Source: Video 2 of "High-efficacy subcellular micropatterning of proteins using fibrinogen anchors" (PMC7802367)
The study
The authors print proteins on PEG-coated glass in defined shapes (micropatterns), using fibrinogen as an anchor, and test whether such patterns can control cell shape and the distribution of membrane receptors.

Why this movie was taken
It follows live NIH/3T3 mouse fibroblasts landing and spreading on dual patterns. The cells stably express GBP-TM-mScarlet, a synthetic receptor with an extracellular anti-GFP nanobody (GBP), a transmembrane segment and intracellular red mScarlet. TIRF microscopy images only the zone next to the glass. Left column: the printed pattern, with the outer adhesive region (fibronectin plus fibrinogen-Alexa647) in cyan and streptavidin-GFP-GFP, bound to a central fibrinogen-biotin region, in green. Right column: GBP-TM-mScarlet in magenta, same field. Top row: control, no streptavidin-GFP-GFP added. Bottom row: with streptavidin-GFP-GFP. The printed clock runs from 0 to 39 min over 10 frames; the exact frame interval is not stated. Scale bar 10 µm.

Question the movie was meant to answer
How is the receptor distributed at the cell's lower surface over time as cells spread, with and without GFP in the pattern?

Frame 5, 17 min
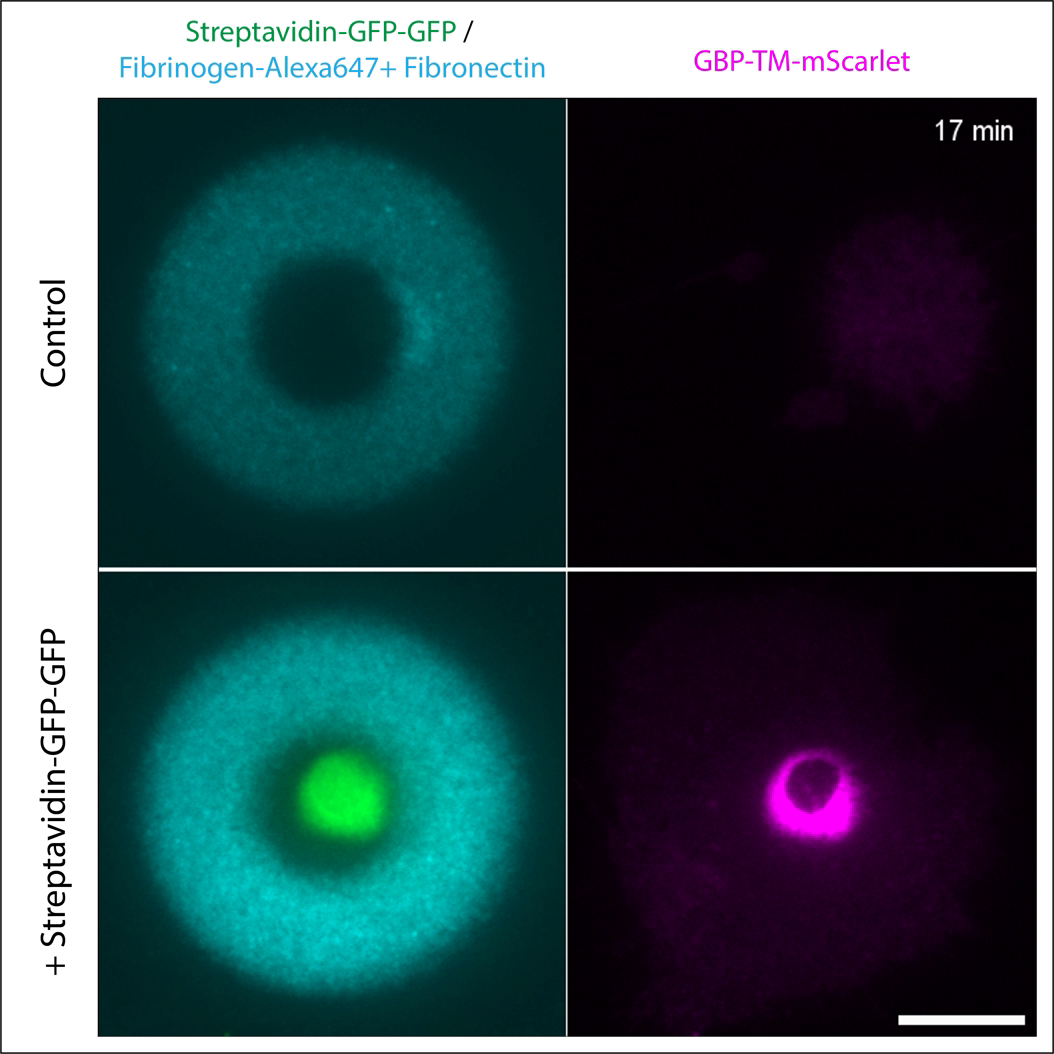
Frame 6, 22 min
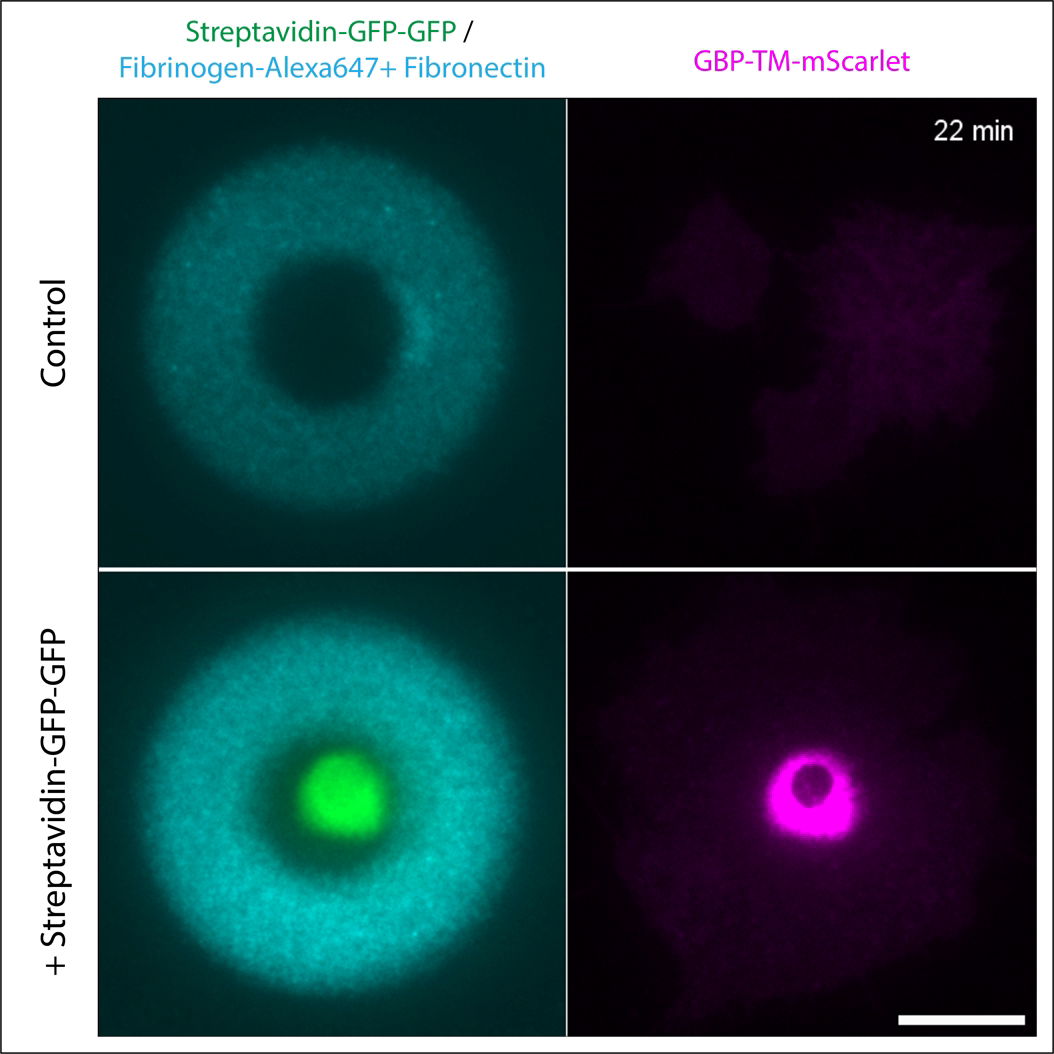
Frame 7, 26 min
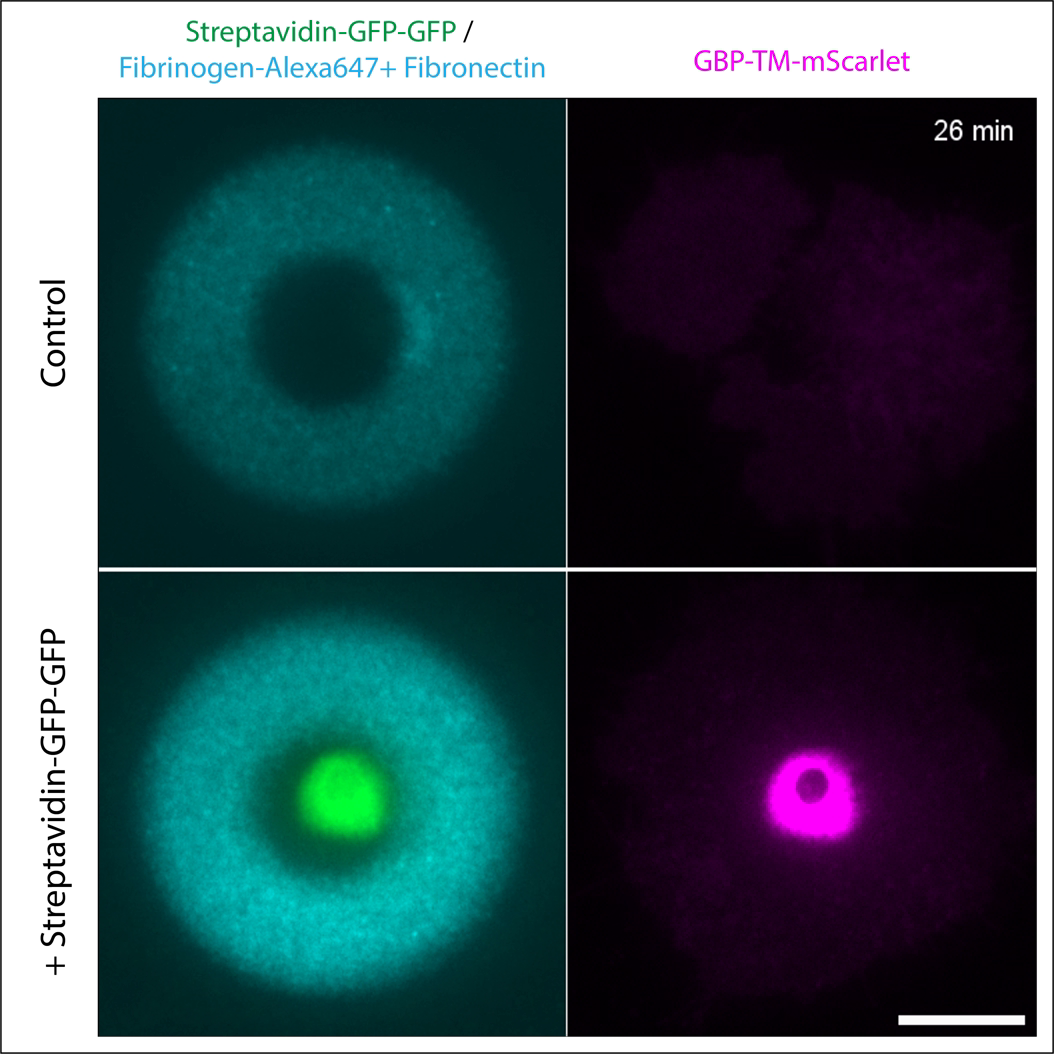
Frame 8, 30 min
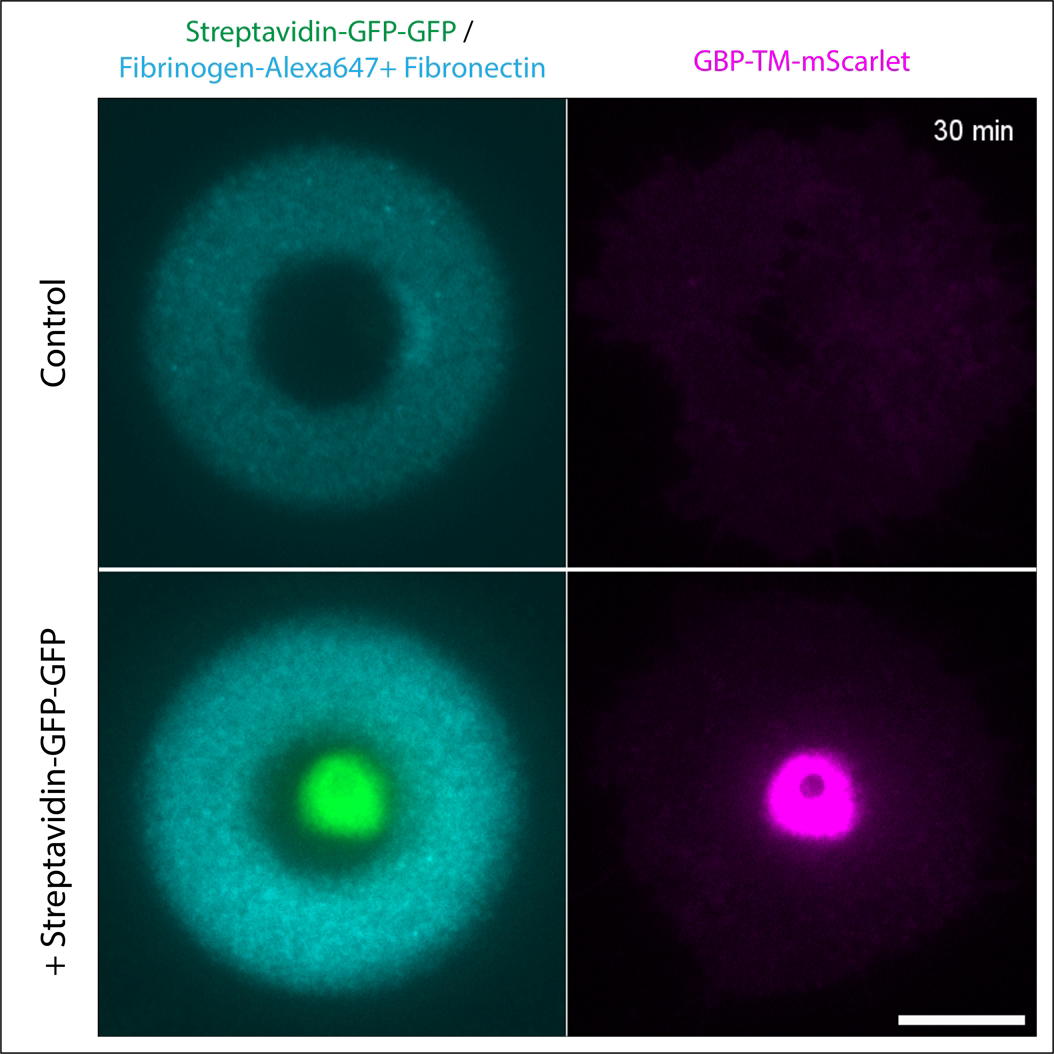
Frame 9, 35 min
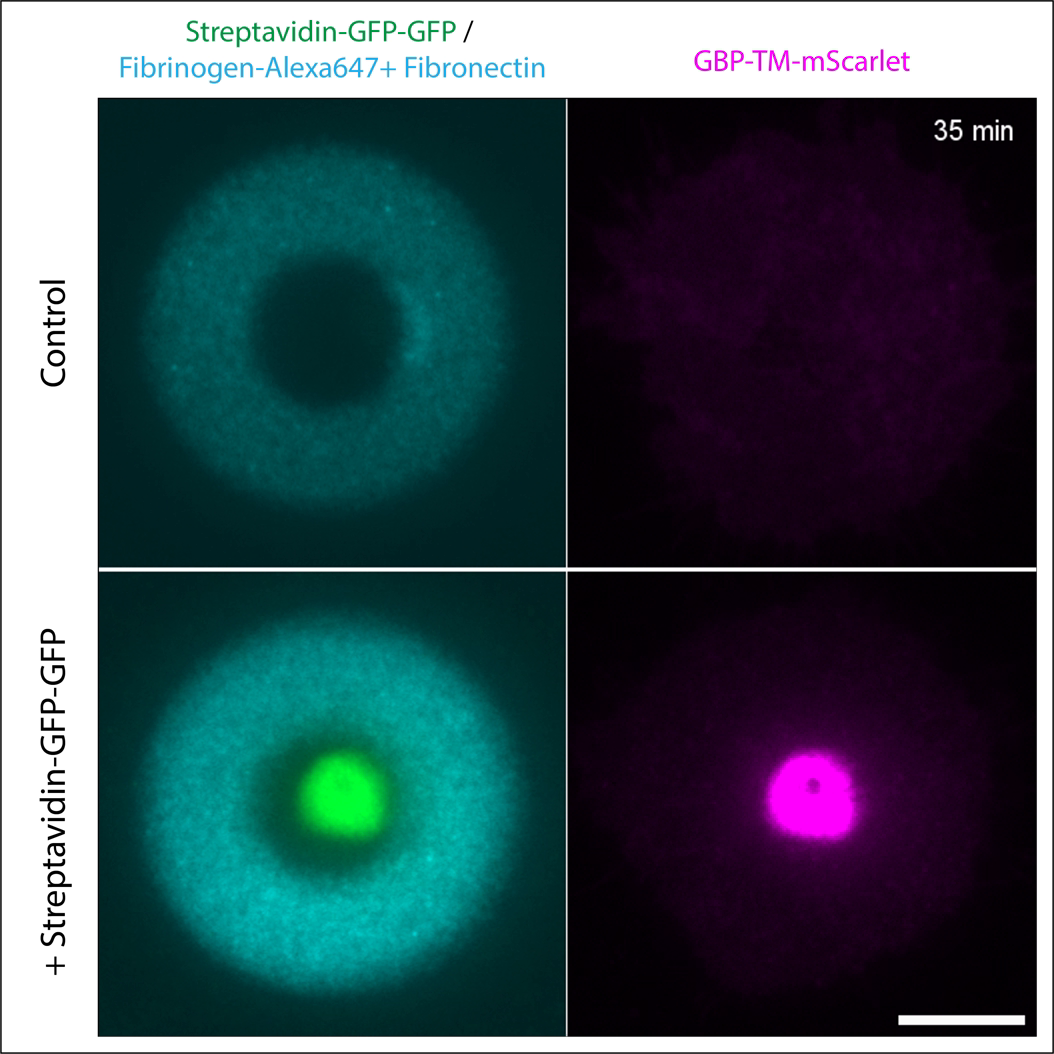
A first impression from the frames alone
Front keeps a nearly constant radial speed, so area filled per interval falls. Earlier notes put the dim centre at about 4.1, 3.2, 2.5, 1.9 and 1.1 µm across at 17, 22, 26, 30 and 35 min, then gone at 39 min. The radius shrinks nearly steadily while newly filled area per interval tends to fall. Inference: a constant receptor supply into uniform GFP should fill constant area and make the front accelerate as the hole shrinks. Steady radial speed fits a process set locally at the front, such as zippering, or a supply declining in step with the perimeter. This counts against the simplest supply-limited model.

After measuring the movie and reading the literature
Receptor fills GFP patch inward at steady speed
In the one cell shown, captured receptors fill a GFP-coated patch from its rim inward at about 0.1 µm per minute, which rules against a constant receptor supply but fits both slow diffusion from outside and a local zippering process.

When a fibroblast carrying an anti-GFP receptor spreads over a GFP patch, the receptor does not brighten the patch evenly. It gathers first at the rim met by the advancing cell, then as a ring whose dim centre shrinks until it nearly closes. This is seen in the one GFP-condition cell of the movie, the same cell as Fig. 6D. The hole radius falls 2.22, 1.80, 1.32, 0.93, 0.46 µm between 17 and 35 min, about 0.1 µm/min at display thresholds 180-240, while newly filled area drops from 5.2 to 2.1 µm2 per interval. Single directions are noisier, and the bright zone is clipped, so bound receptor cannot be totalled.

The first reader's reasoning is half right. Constant receptor supply fails: fitted to the first four radii, it predicts a closed hole at 35 min in 7 of 7 threshold choices, even after allowing for the GFP gradient, yet a hole remains. Mean uptake of 32 cells in the paper also slows.

But constant supply is not the only supply-limited model. Receptor from outside must diffuse across an occupied, widening ring, so delivery falls as the hole shrinks. In a disc this nearly cancels the shrinking perimeter and gives almost constant speed. It fits about as well as a straight line (RMS 0.014-0.062 against 0.017-0.050 µm), and a simulation with fitted parameters agrees within 0.06 µm. Steady speed therefore cannot separate diffusion-limited trapping from zippering.

No available test does. Against diffusion, the residual hole at 39 min outlasts its prediction in 4 of 4 thresholds, and the depletion expected elsewhere in the cell was not clear. Against membrane held off the glass, the hole is at or above ordinary membrane plus modelled scatter, though that model is crude. I lean to diffusion at about 55%, with a local process at about 25%. Video 3 shows even filling by Notch, but with a different receptor, ligand and cell.

The text read does not describe the front, although Fig. 6D shows it. Diffusion-fed moving boundaries and binding-limited fronts are established in theory and vesicle work. What remains is a front speed from one cell. Faster unsaturated imaging of many cells, with varied patch radius and GFP density and bleaching recovery in the hole, would decide the mechanism.

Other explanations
1. Process set locally at the front, such as zippering or slow local binding (about 25%). For: constant speed, or speed inversely proportional to GFP, fits equally well (RMS 0.017-0.050 and 0.022-0.050) and predicts frames 9-10 at least as well in most threshold choices. Against: the hole floor (79 to 180) is at or above ordinary membrane plus modelled scatter (74 to 144), which does not suggest membrane held away from the glass. The scatter model is crude. Not excluded.

2. Constant receptor supply (under 5%). Fails 7 of 7 threshold choices, with or without the GFP profile.

3. Membrane not yet over the centre (about 10% from frame 5 on; it contributes at frames 3-4). For: the 1 control cell has a central gap that closes by 35-39 min. Against: membrane surrounds the disc by frame 5 and the hole is not dark.

4. Display clipping or blooming as the whole cause (about 5%). Closure time depends on fixed threshold, but slope does not and the outer edge hardly moves.

5. GFP gradient, 172 at the hole centre against 139 at 1.9 µm: a contributor that slows the late front, not a full alternative.

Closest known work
Nearest opened theory: PMC5451813, receptor-diffusion-mediated particle wrapping. Same: moving boundary between bound and free receptor, fed by diffusion, dependent on ligand distribution. Differs: outward wrapping of a cylinder, no cell data.

PMC2715897 (opened): constant-speed SNARE adhesion patches, and a summary of vesicle work where patch growth is diffusion-limited at low ligand density and binding-limited at high. Same: front kinetics used to infer mechanism. Differs: outward growth; its regimes do not transfer directly to an inward-closing ring.

PMC7802367 (source, opened): same cell and mean uptake; no front analysis.

PMC9240675, PMC8630788, PMC7225972, PMC9900515: abstracts only; no inward front mentioned.

Left as new: measured speed of an inward-closing receptor front in one cell on a micropattern.

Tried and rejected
Adaptive-threshold and directional values in a check swapped x and y; redone in a check. Constant supply rejected, including GFP-weighted. Exponential radius decay worse (RMS 0.094-0.137). Larger reservoirs worse. Uniform-GFP simulations no better than 0.13 µm, and simulations in a check were untuned. Bound-receptor integration abandoned because of clipping. Peripheral depletion inconclusive. Held-out prediction could not separate diffusion from a local process, and its last point leans against diffusion. A check only tested a package import. Video 3 core and rim rise together (69.5/71.1 at frame 11, 122.5/123.5 at frame 40); its frames checked repeat in pairs.

